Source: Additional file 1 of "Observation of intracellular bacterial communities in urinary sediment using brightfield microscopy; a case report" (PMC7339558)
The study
The authors examine fresh urine sediment from two patients, one with symptoms of urinary tract infection and one with a recurrent infection. They test what a simple supravital stain and an ordinary brightfield microscope can show about the shed cells and any bacteria with them. Escherichia coli is the usual cause of such infections.

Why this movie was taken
It accompanies case 1, a 50-year-old man with pelvic pain, painful urination and blood in the urine. His urine was centrifuged and the fresh, unfixed sediment stained with Sternheimer-Malbin (safranin O plus crystal violet), which adds contrast to formed elements and stains structures that have lost their vitality. The paper reports superficial urothelial cells, scarce squamous cells and more than 100 erythrocytes per field in this sample. Single brightfield colour view, 40× magnification; pink to purple is the dye, with no fluorescent marker. No clock or scale bar is visible in the two frames supplied; frame interval and duration are not stated. The file has only a bare caption; its link to case 1 comes from the text.

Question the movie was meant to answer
What can be seen in and around the shed cells in fresh stained sediment, and does anything there move, and where?

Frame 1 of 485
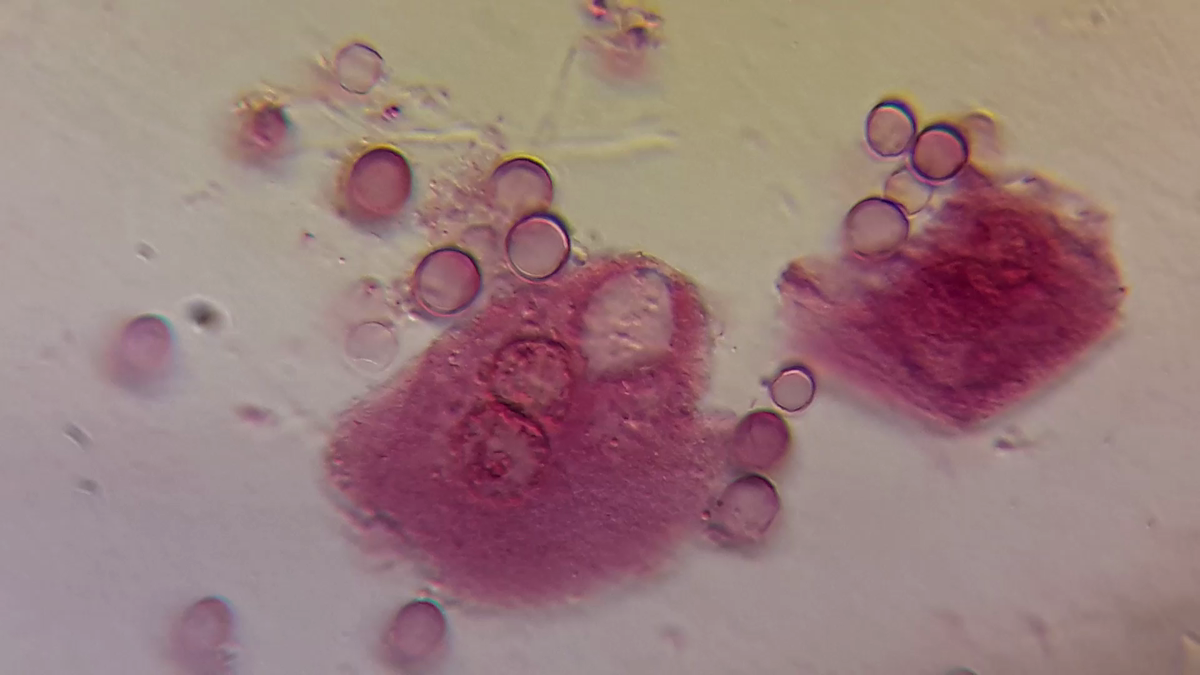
The bladder lining has shed a superficial (umbrella) cell into this urine, and the specimen tests whether such cells carry living bacteria. The large cell's broad cytoplasm and two adjacent nuclei fit that identity, since umbrella cells are often binucleate. In the intact bladder these cells seal the tissue from urine with uroplakin plaques and tight junctions, and add or retrieve apical membrane as the bladder fills and empties. In mouse infection models, uropathogenic E. coli bind uroplakin through FimH, enter these cells and multiply inside; shedding them expels bacteria but exposes the layers beneath.

Dye fills the cytoplasm and outlines the nuclear chromatin, so this cell has probably lost its membrane barrier. Beside the nuclei, a sharply bounded oval compartment stays pale. Its outer end lies against the cell's free margin and its inner end faces the cell body, where several of the grains it holds are elongated and lie across it. It could be a degenerative vacuole or a bacteria-filled one; a single frame cannot separate these, and motion within it would help. The neighbouring angular cell is more densely stained and creased, probably a degenerating epithelial cell, possibly squamous.

Round bodies around both are mostly erythrocytes, consistent with his bleeding; the palest, thin-rimmed ones have probably lost haemoglobin as ghosts. Small particles lie outside the cells, but their shape alone does not establish them as bacteria.

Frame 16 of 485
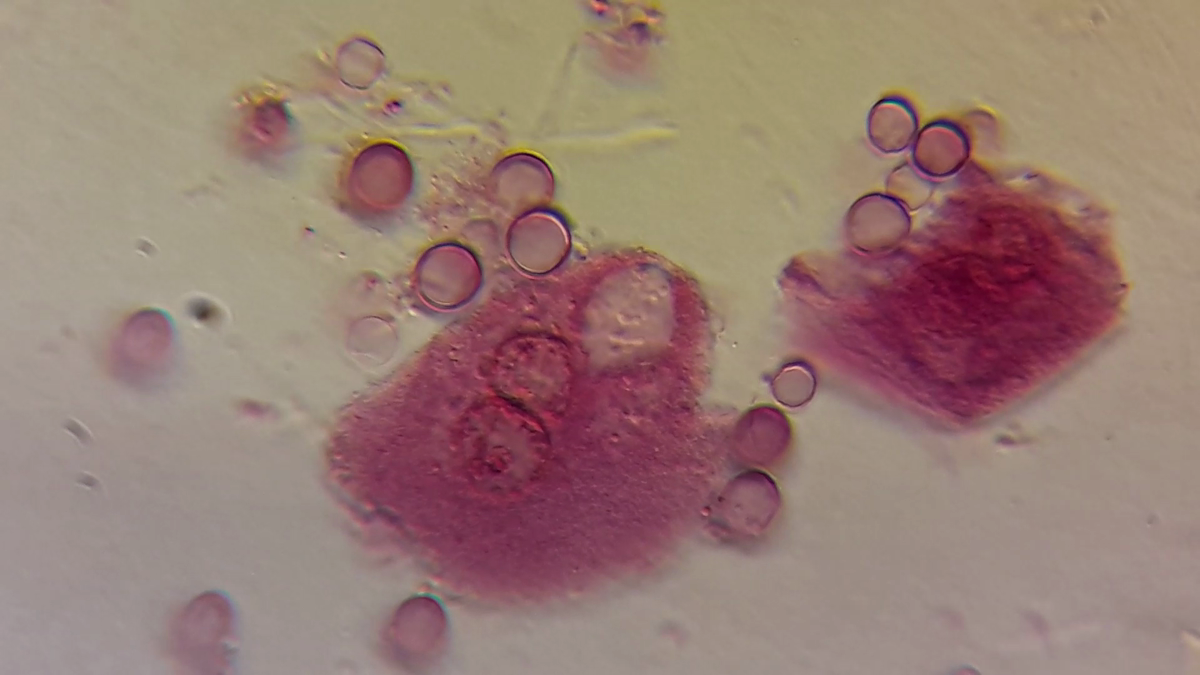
The grains in the inner half of the umbrella cell's pale compartment are moving. A row in the middle becomes a brighter, curved grain, and the elongated grain at the inner end turns slightly to lie almost straight across, while the chromatin of both nuclei and the compartment's boundary keep their pattern. A focus change would alter the nuclei too, so this is real movement of particles in fluid, either bacteria or degenerative granules jostled by Brownian motion. The grains toward the outer end are blurred and change little, so not everything in the compartment is equally free, and bacteria are still unproven.

The cells around it stay put. The erythrocytes, the ghosts and the creased neighbouring cell keep their places around the umbrella cell, so they are probably settled or adherent, and no strong current is carrying material past them. Dye content shows no clear change, and neither epithelial cell changes shape, as expected for shed cells that have probably lost viability.

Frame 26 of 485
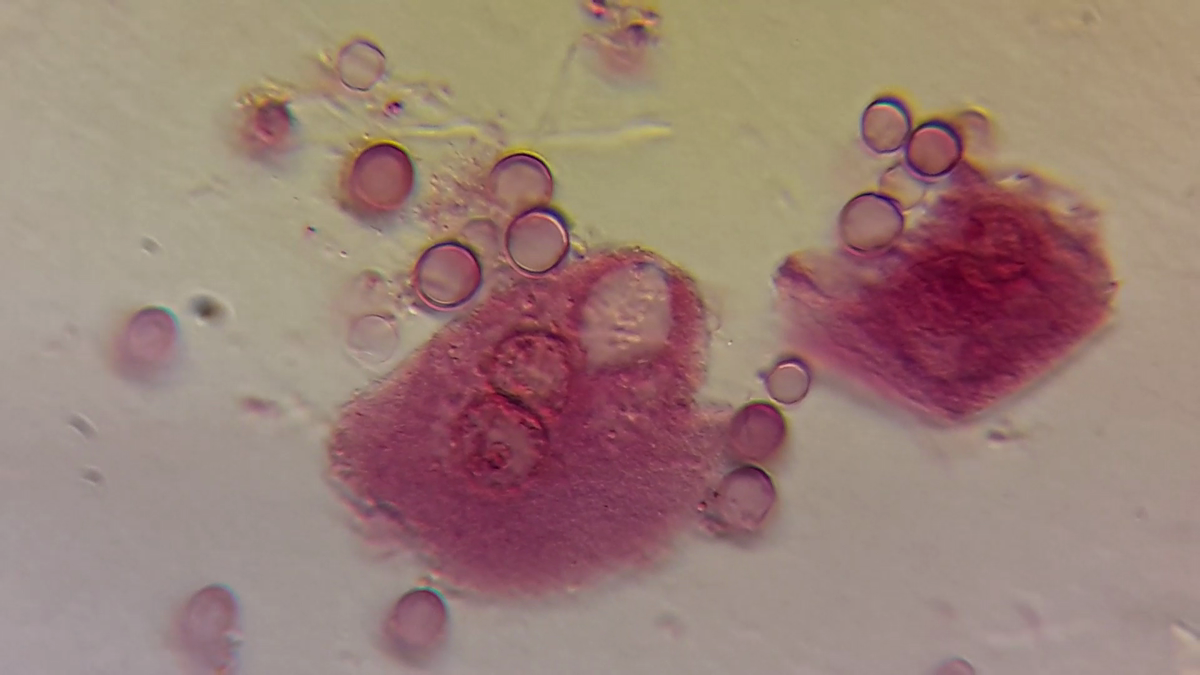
The grains in the middle of the umbrella cell's pale compartment keep moving, while one at the inner end can be followed. The curved middle grain flattens into a short, straight one, and the elongated inner grain stays lying across the compartment at nearly the same tilt. Both nuclei keep their chromatin pattern, so focus does not explain the change. A grain that keeps its elongated form from frame to frame behaves as one rod-like body, which fits a bacterium better than a round granule but does not identify it. There is no swimming run, and Brownian motion remains possible.

Outside it, no cell moves independently. The angular cell and its attached erythrocytes shift slightly inward late in the interval, but the sediment on the opposite side does too, which indicates a small change in image scale rather than migration or contraction. Both epithelial cells keep their shape and staining, so there is no sign of further swelling or lysis.

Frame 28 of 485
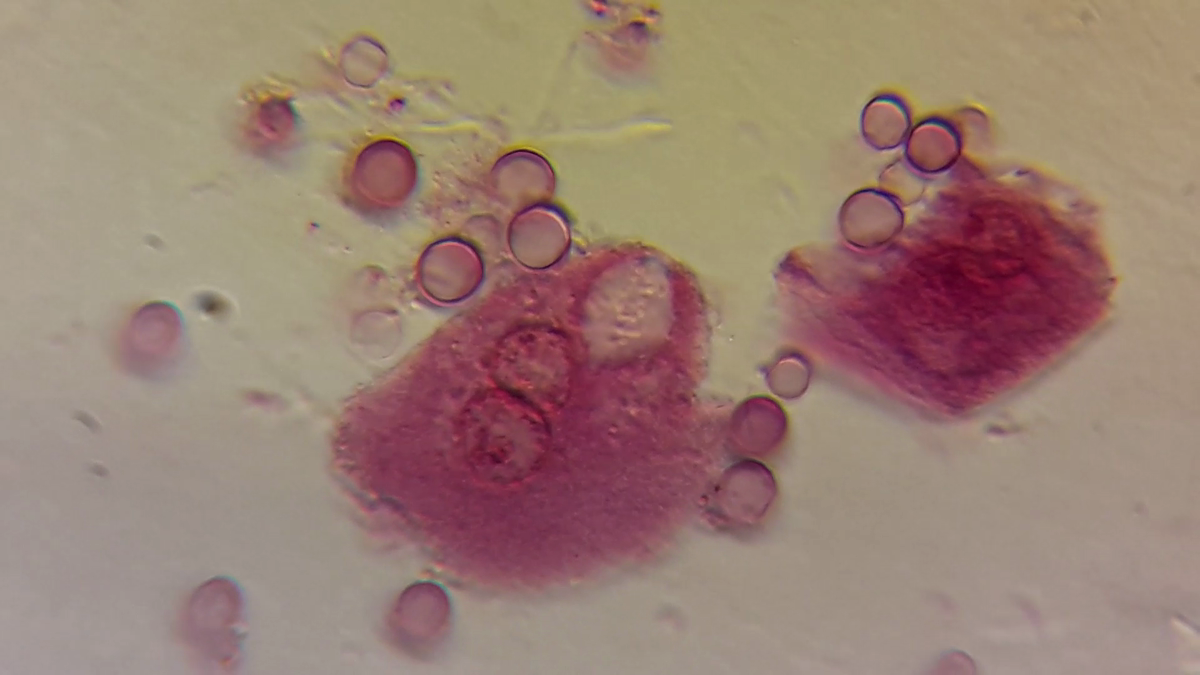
The grains inside the umbrella cell's pale compartment mostly hold their arrangement over these two frame steps. The same bright cluster sits toward the middle, with only slight differences in spacing that are too small to separate from a focus change. Since the pattern carries over from frame to frame, the grains are probably real particles rather than image noise, and they shift little on this timescale. If the movie runs at ordinary video speed, which is not stated, a freely swimming *E. coli* could cover a micrometre or more here, but no grain clearly makes such a run. Crowding, confinement or tumbling could hide swimming, so this does not rule bacteria out, and Brownian jostling still fits.

Both epithelial cells and their neighbouring erythrocytes keep their shape and staining. The sediment shifts together, with a further small change in scale and focus, so none of that displacement is cell movement.

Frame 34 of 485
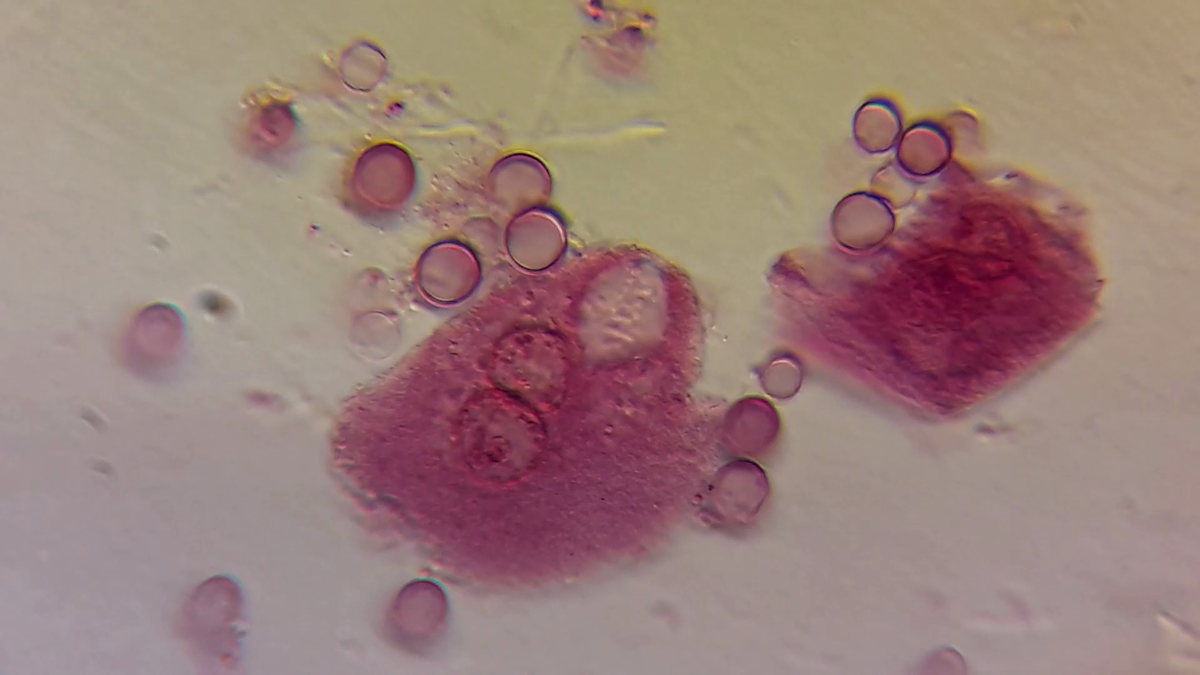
The rod-like grain at the inner end of the umbrella cell's pale compartment is turning: it has tilted from about 11 to 19 degrees off the line across the compartment. The middle grains shift only slightly. More grains now appear toward the outer end and the nuclear side, but they come up in place as focus changes, so they have sharpened rather than arrived. The chromatin clumps in the two nuclei act as a built-in control and keep their arrangement. Slow turning without a visible run fits a crowded or confined bacterium, and equally a passive rod turned by Brownian motion.

The angular cell and its attached erythrocytes move inward together without changing shape, continuing the change in image scale rather than migrating. The small erythrocyte beside it carries a tiny projection that was already present, either a membrane bleb or an adherent particle, so no new budding is shown.

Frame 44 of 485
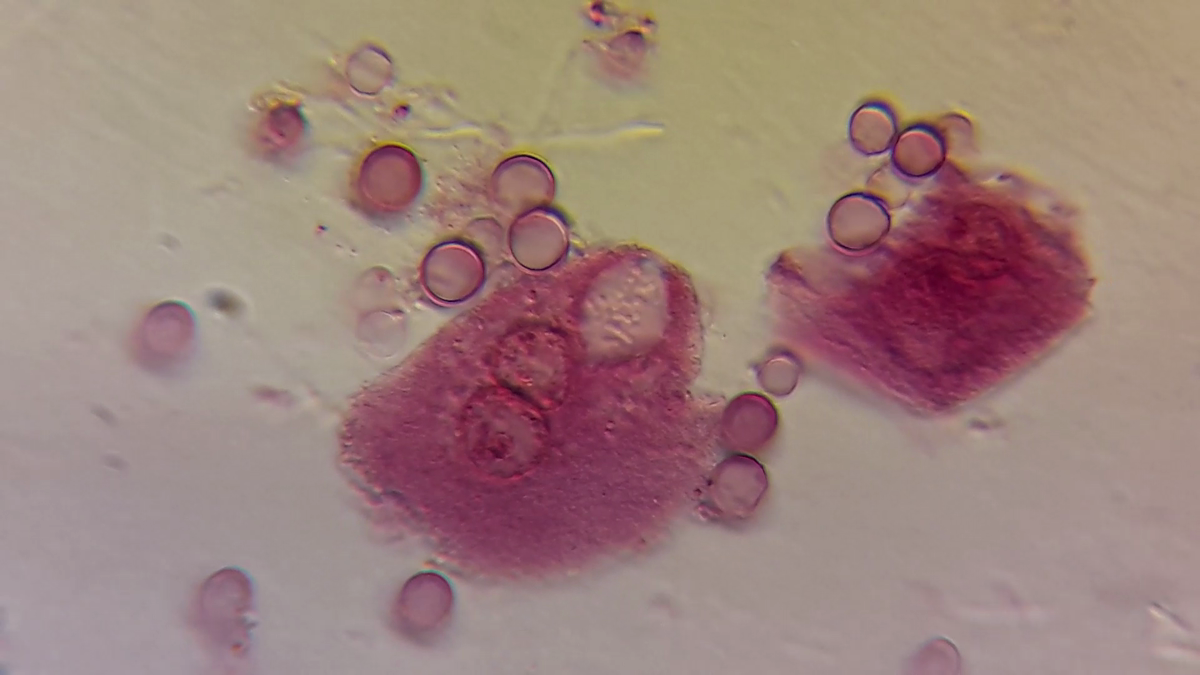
The rod-like grain at the inner end of the umbrella cell's pale compartment keeps turning, from about 19 to about 30 degrees, without leaving its place. A second short rod in the middle tilts the same way. The other grains hold their arrangement, and those toward the outer end only sharpen with focus, so the motion is limited to particular grains and does not stir the whole content.

The grains also look pale while the cytoplasm around them is heavily stained. Because this stain favours structures that have lost vitality, that would fit living bacteria excluding dye. It would equally fit degenerative granules that bind little dye, a compartment membrane that keeps dye out, or plain refraction, since particles this small look bright or dark in brightfield depending on focus.

The angular cell keeps its creases and attached erythrocytes. It shifts inward with them while sediment on the opposite side also shifts inward, so the changing image scale, not cell movement, explains the displacement.

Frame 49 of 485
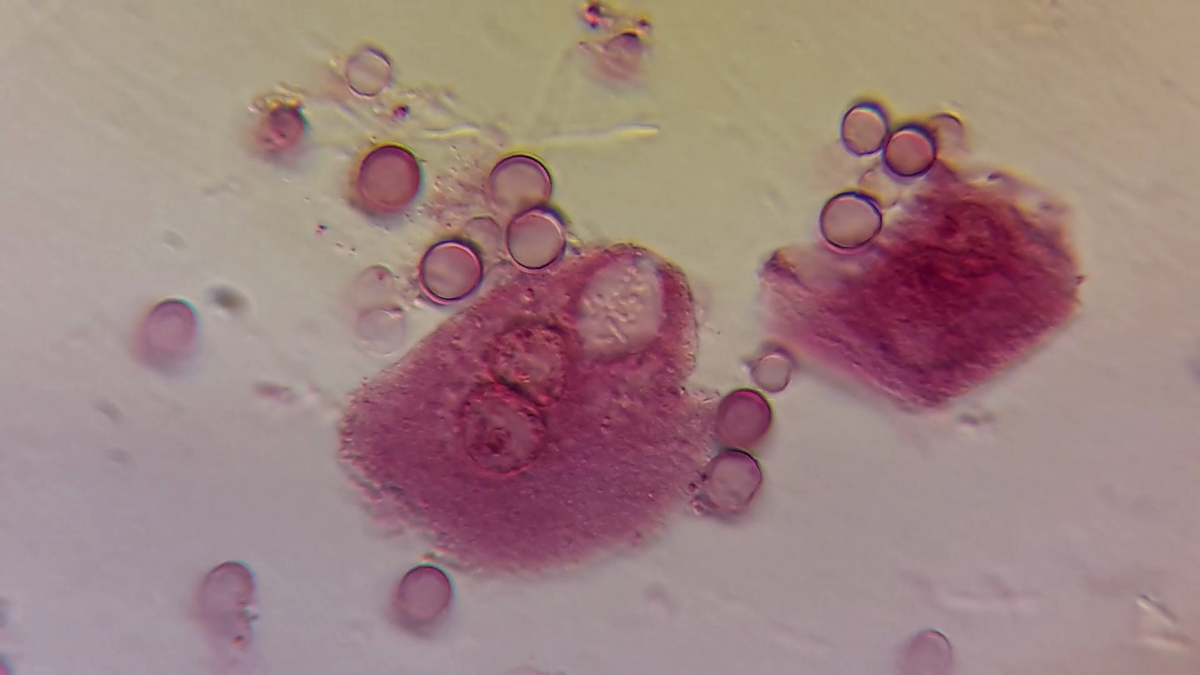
The rod-like grain at the inner end of the umbrella cell's pale compartment swings further within these five frame steps, to about 47 degrees, so its far end now points at the compartment's inner border. Its centre stays in place, so it pivots without travelling. The compartment's rim and the chromatin of both nuclei keep their pattern, and the grains toward the outer end hold their positions. Pivoting in place fits a bacterium that is crowded or held at one point, and also a passive rod turned by Brownian motion.

Small particles outside the cell offer a comparison: the dark specks near the erythrocytes beyond the nuclei hold their relative places. Those particles are probably stuck to the glass or to mucus, so their stillness does not show that Brownian motion is absent inside the compartment.

The angular cell and its erythrocytes again move inward without deforming, together with the continuing scale change, and neither epithelial cell shows swelling or lysis.

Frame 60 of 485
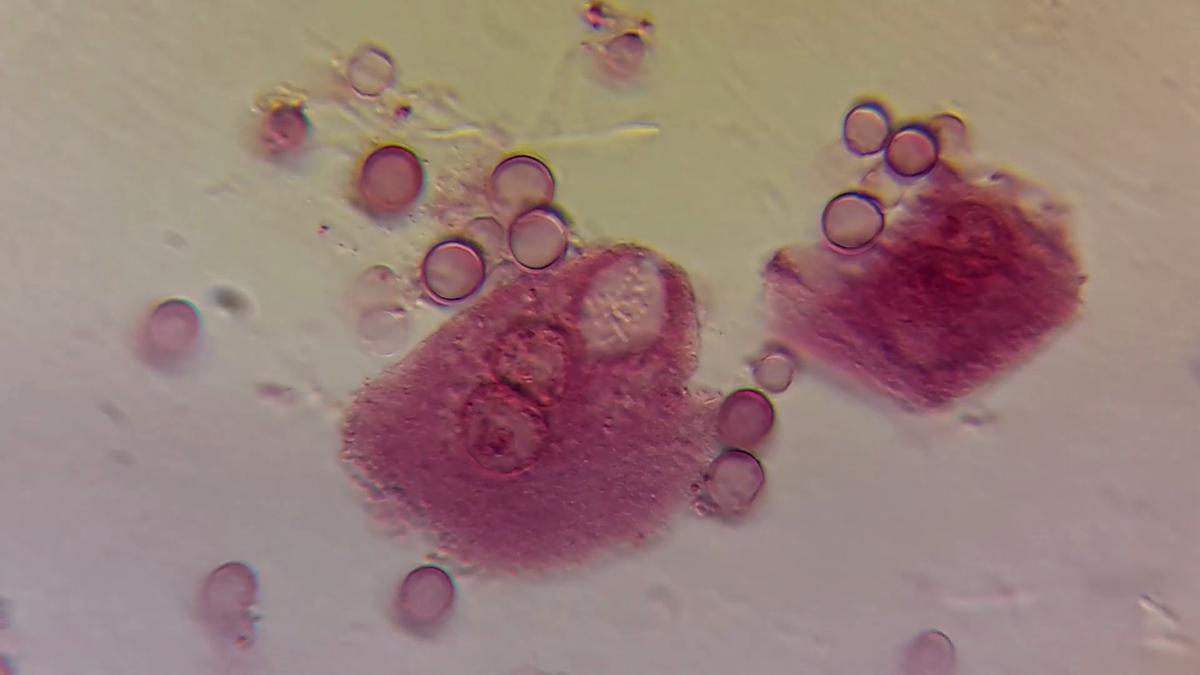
The rod-like grain at the inner end of the umbrella cell's pale compartment now holds its steep tilt and its place, with only a small wobble. The short rods just above it in the middle shift slightly. A slanting row of small grains from the outer end to the middle, a bright grain on the far side and a pair beside the nuclear wall all stay fixed, so the compartment holds both anchored and movable grains.

With the erythrocytes taken as 7 µm, the pivoting rod is about 3 µm long and under 1 µm wide, a shape that fits *E. coli*. In experimental infections, *E. coli* escapes its entry vesicle into the cytosol to build communities (PMC11420784), and in cultured human bladder cells it multiplies there in a near-round form (PMC12407437). Rods in a sharply bounded space would therefore fit a vacuole better than that stage, if they are bacteria.

Outside, the angular cell, its erythrocytes and the small particle below its tip keep their spacing. All these cells shift slightly the same way, so this is drift of the whole view, and the earlier scale change has stopped. Neither epithelial cell swells or lyses.

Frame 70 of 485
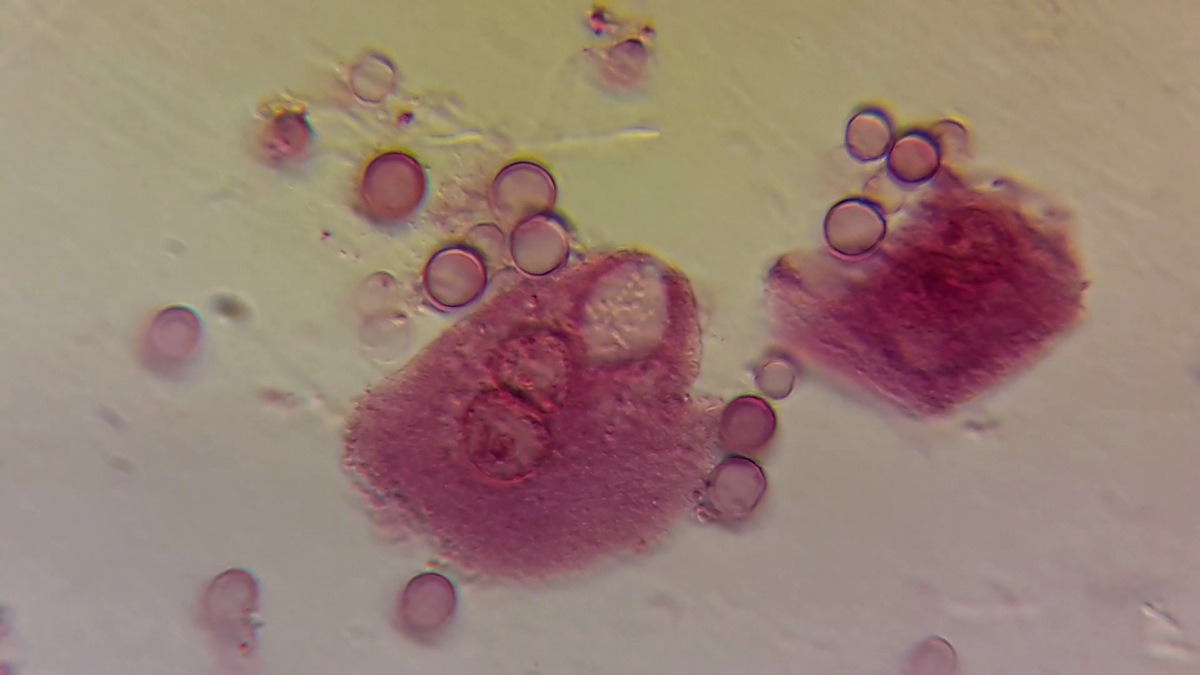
Small grains in the middle of the umbrella cell's pale compartment spread toward the side away from the nuclei, one of them lying clearly closer to the far wall. The rod at the inner end keeps its tilt and place, and the row of grains toward the outer end does not move. Both nuclei keep their chromatin pattern, so this is movement of the grains and not a focus change. If the cell is dead, as its staining suggests, its own motor proteins are unlikely to drive it, leaving bacterial motility or thermal jostling of loose particles. No grain makes a run that would favour motility.

Outside, all the cells shift slightly together, with no independent movement. The angular cell and its attached erythrocytes keep their shape and spacing.

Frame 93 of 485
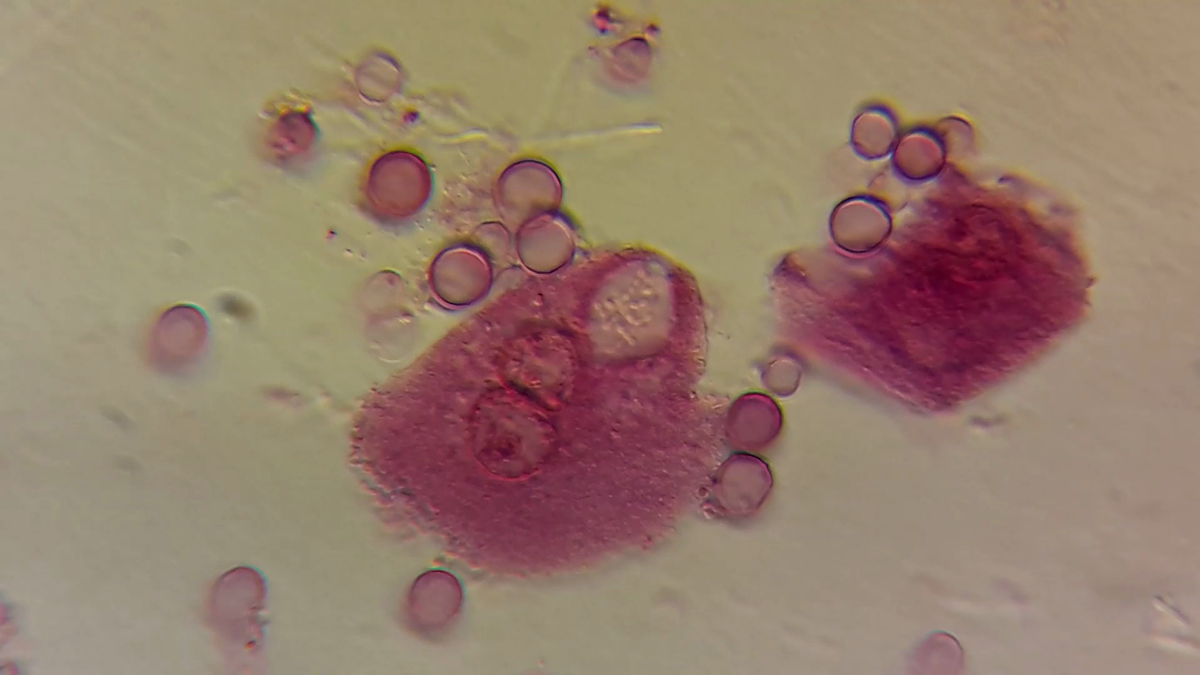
The separate small grains in the middle of the umbrella cell's pale compartment have come together into a curved line, while the rod at the inner end still pivots around the same spot and the outer row stays fixed. Both nuclei keep their chromatin pattern, so the grains themselves have moved.

The movement never carries these grains across the compartment. Brownian motion of loosely held particles would continue like this indefinitely. Bacterial movement would also fit, but only while the cells keep the ion gradient that turns their flagella, so a flagellar uncoupler that stopped the motion would separate the two.

Outside, the free end of the pale, probably mucous strand beyond the nuclei has bent away from the umbrella cell by more than half a micrometre, so the fluid around the cells is not perfectly still. The compartment does not visibly swell. The angular cell, its erythrocytes and the other settled cells shift together, which is drift of the view.

